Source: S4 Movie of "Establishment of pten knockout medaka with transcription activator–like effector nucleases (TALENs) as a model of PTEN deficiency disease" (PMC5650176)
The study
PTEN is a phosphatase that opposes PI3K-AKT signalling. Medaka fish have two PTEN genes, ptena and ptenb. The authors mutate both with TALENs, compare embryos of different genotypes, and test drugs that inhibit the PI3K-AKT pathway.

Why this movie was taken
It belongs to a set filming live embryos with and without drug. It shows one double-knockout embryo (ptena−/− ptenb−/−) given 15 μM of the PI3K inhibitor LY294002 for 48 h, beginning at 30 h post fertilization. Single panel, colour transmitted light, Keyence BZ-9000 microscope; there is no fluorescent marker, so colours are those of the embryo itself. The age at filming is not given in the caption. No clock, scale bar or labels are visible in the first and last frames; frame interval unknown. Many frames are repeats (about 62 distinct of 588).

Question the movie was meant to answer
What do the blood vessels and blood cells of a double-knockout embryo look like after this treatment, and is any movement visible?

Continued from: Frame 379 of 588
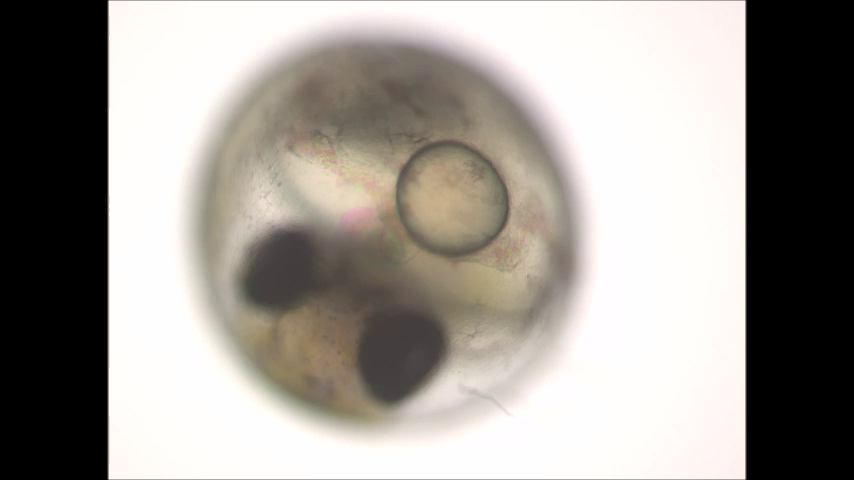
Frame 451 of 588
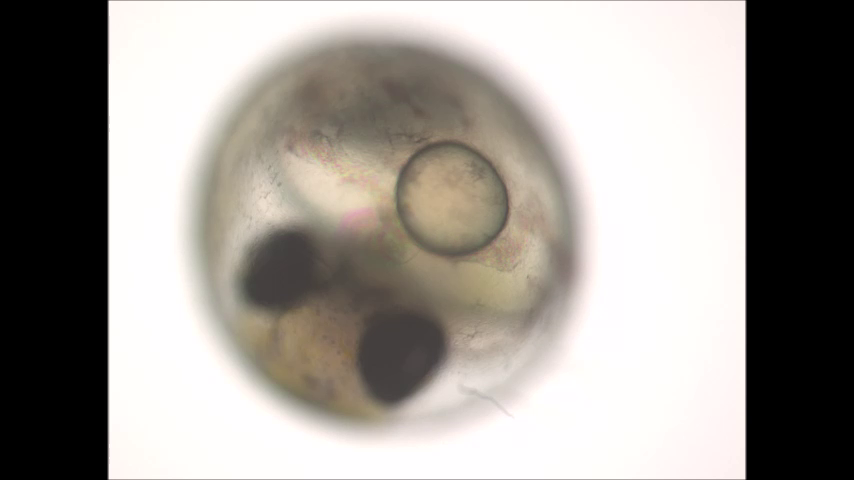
Red cells probably flow toward the heart whichever way the egg rocks. Chorion fringes change sides early, stay reversed for a while, then return to their original sides, while the eyes and droplet barely shift. Through all of this the speckle in the band is clearly displaced along the band toward the heart, with a weaker shift in the same sense across the droplet. Rocking would reverse the shift, and back-and-forth jostling would leave no preferred direction, so one-way flow is the better reading.

The thin-walled patch beside the droplet changes gradually: it loses part of its rounded, tinted edge and ends with a different mottled pattern. This is compatible with a beating wall whose sampled phase slowly drifts, or with a slight change of focus or position, and no contraction and refilling follows. The neighbouring spot keeps its tint even when the egg's fringes reverse, so rocking does not create it. Borders hold, without visible net filling, draining or vessel remodelling.

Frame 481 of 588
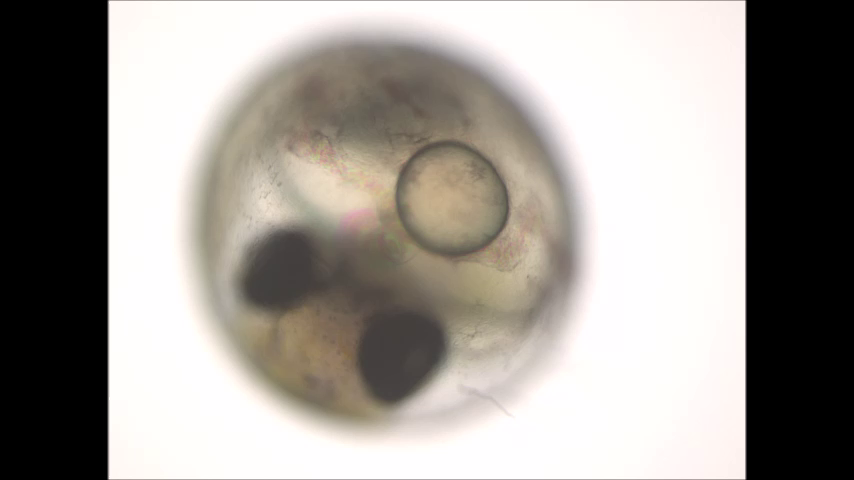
The embryo shows no new circulatory event, and red cells probably keep flowing toward the heart in paths whose blood content stays about steady. In the band and across the droplet, the fine speckle rearranges between images and its colour components remain displaced toward the heart, while the borders and nearby pigment cells hold their places. Chorion fringes weaken to almost nothing, so rocking cannot be the main source of the speckle.

The presumed heart or inflow region holds its altered, mottled pattern with a faint curved edge beside the droplet. The pattern is steady over the interval, so it shows no contraction and refilling. A beating wall sampled at a slightly different phase from earlier could give it, as could a small change of focus. The neighbouring tinted spot barely changes, so it adds no evidence of beating. No vessel remodelling is visible.

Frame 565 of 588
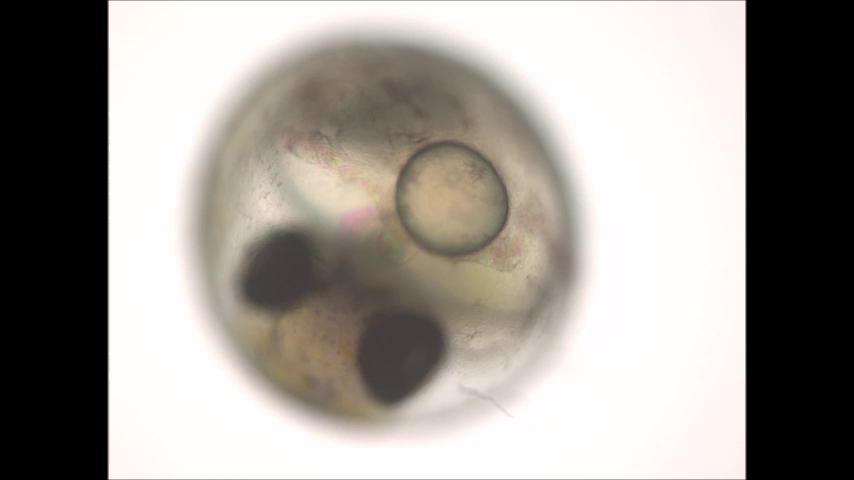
The presumed heart or inflow region regains its earlier appearance. The thin-walled patch beside the oil droplet, mottled at the start, recovers its rounded, separately tinted outlines by the end, while chorion fringes switch sides early, stay reversed, then nearly fade as the egg settles. The slow recovery could be a beating wall whose sampled phase drifts back, but the egg settles over the same time, so a small change of position or focus could also restore the view. It forms no ordered contraction and refilling, so pumping remains unproven. The neighbouring spot keeps its tint.

Red-cell speckle persists on both sides of the droplet with little change in strength. Its colour components are displaced toward the heart, clearly across the droplet and more weakly in the band, through both directions of rocking, so blood probably keeps returning to the heart without slowing visibly. Borders hold, without visible net filling, draining or vessel remodelling.

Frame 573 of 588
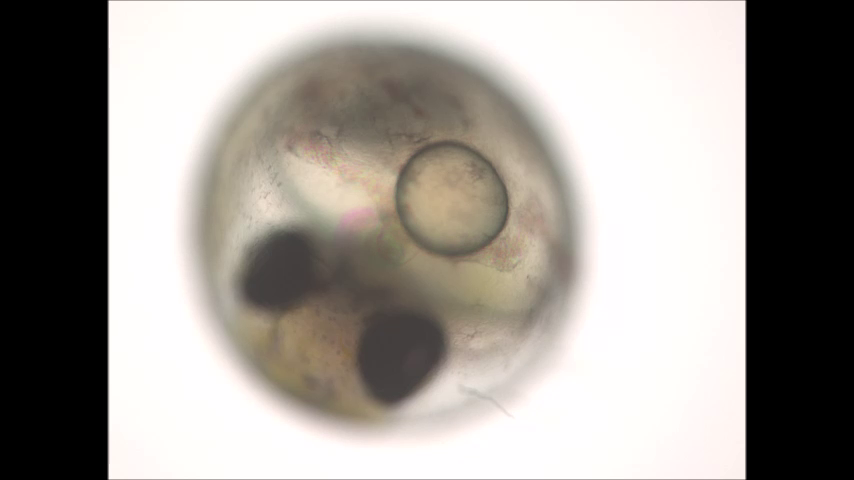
The embryo shows no new circulatory event while the egg stays quiet, with weak chorion fringes and the eyes and droplet fixed. Red cells probably still flow along the band toward the heart: the colour-split speckle is at least as clear at the end as at the start and remains displaced toward the heart. Speckle also persists across the droplet, shifted toward the heart from that side, within a ragged border that holds. Blood therefore seems to keep passing through both paths without visible net filling or draining, although no single cell can be followed and so short an interval adds little on its own.

The presumed heart or inflow region keeps its split-tint curved outline beside the droplet with almost no change. This fits a beating wall caught at a similar phase, but shows no contraction and refilling. The neighbouring tinted spot is unchanged.

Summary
In a normal medaka embryo, the heart pumps red cells through endothelial vessels and collects them again across the yolk. PTEN removes PIP3, so this double mutant should have high AKT signalling; LY294002 lowers PIP3 production instead. The embryo had pigmented eyes and haemoglobin-tinted red cells in two broad paths, one on each side of the oil droplet, that converge on the presumed heart between the head and the droplet (frame 1). They are probably the Cuvierian ducts. Colour-split speckle, clear from about frame 31, persisted in these paths in the nearly still egg (frames 281 and 305–379) and to the end (frame 573), while borders and pigment cells held their places. Within single images, the speckle was displaced along each path between colour exposures, in opposite directions across the yolk but toward the heart in both, which indicates one-way flow. The presumed heart swapped tints between frames 1 and 7, then kept nearly the same look, apart from a slow change in the thin-walled patch after about frame 420 that reversed by frame 565. The egg rocked repeatedly, notably around frames 31, 233–249 and 508–523. No vessel remodelling, net filling or draining was visible. The frame interval is unknown, so no rates can be given.

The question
The movie answers most of it. After treatment, red cells occupy broad, ragged-edged paths on the yolk, and wild-type yolk vessels in the companion movie look similarly broad. Movement is visible indirectly: taken over the whole movie, more than four in five distinct images show the speckle shifted toward the heart rather than away, by roughly a tenth of the droplet's diameter between exposures in the band. The direction relies on the exposure order read from the wild-type tail, where artery and vein run oppositely. The heartbeat itself is not followed through a cycle. The untreated double mutant's companion movie shows no comparable moving speckle in yolk channels, only changes beside its heart, so treatment may have helped blood return form. One embryo of each, in different views and possibly of different ages, cannot prove that; vessels in the trunk and head are out of focus.

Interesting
First, two neighbouring regions beside the droplet exchange tints between frames 1 and 7, then stay nearly constant, whereas parts of the wild-type heart change tint strongly from image to image. This could be a heart sampled at a similar phase each time, or one that moves little. Confidence is low, because the first images are coarse. High-speed single-exposure imaging with a heart-muscle reporter would test it.

Second, both yolk paths carry cells toward the heart while keeping their borders, so inflow and outflow probably balance. I am fairly confident of directed movement, less of its speed or of a complete circuit through the trunk. Tracking labelled red cells inside labelled endothelium, and injecting a tracer to test connection and leakage, would decide.

Third, the egg rocks around a nearly fixed position. Rhythmic contraction of the yolk surface is known in medaka, so this could be the source, but stage vibration is equally plausible. Filming beside a fixed egg and a wild-type sibling, with a contraction blocker, would separate them.

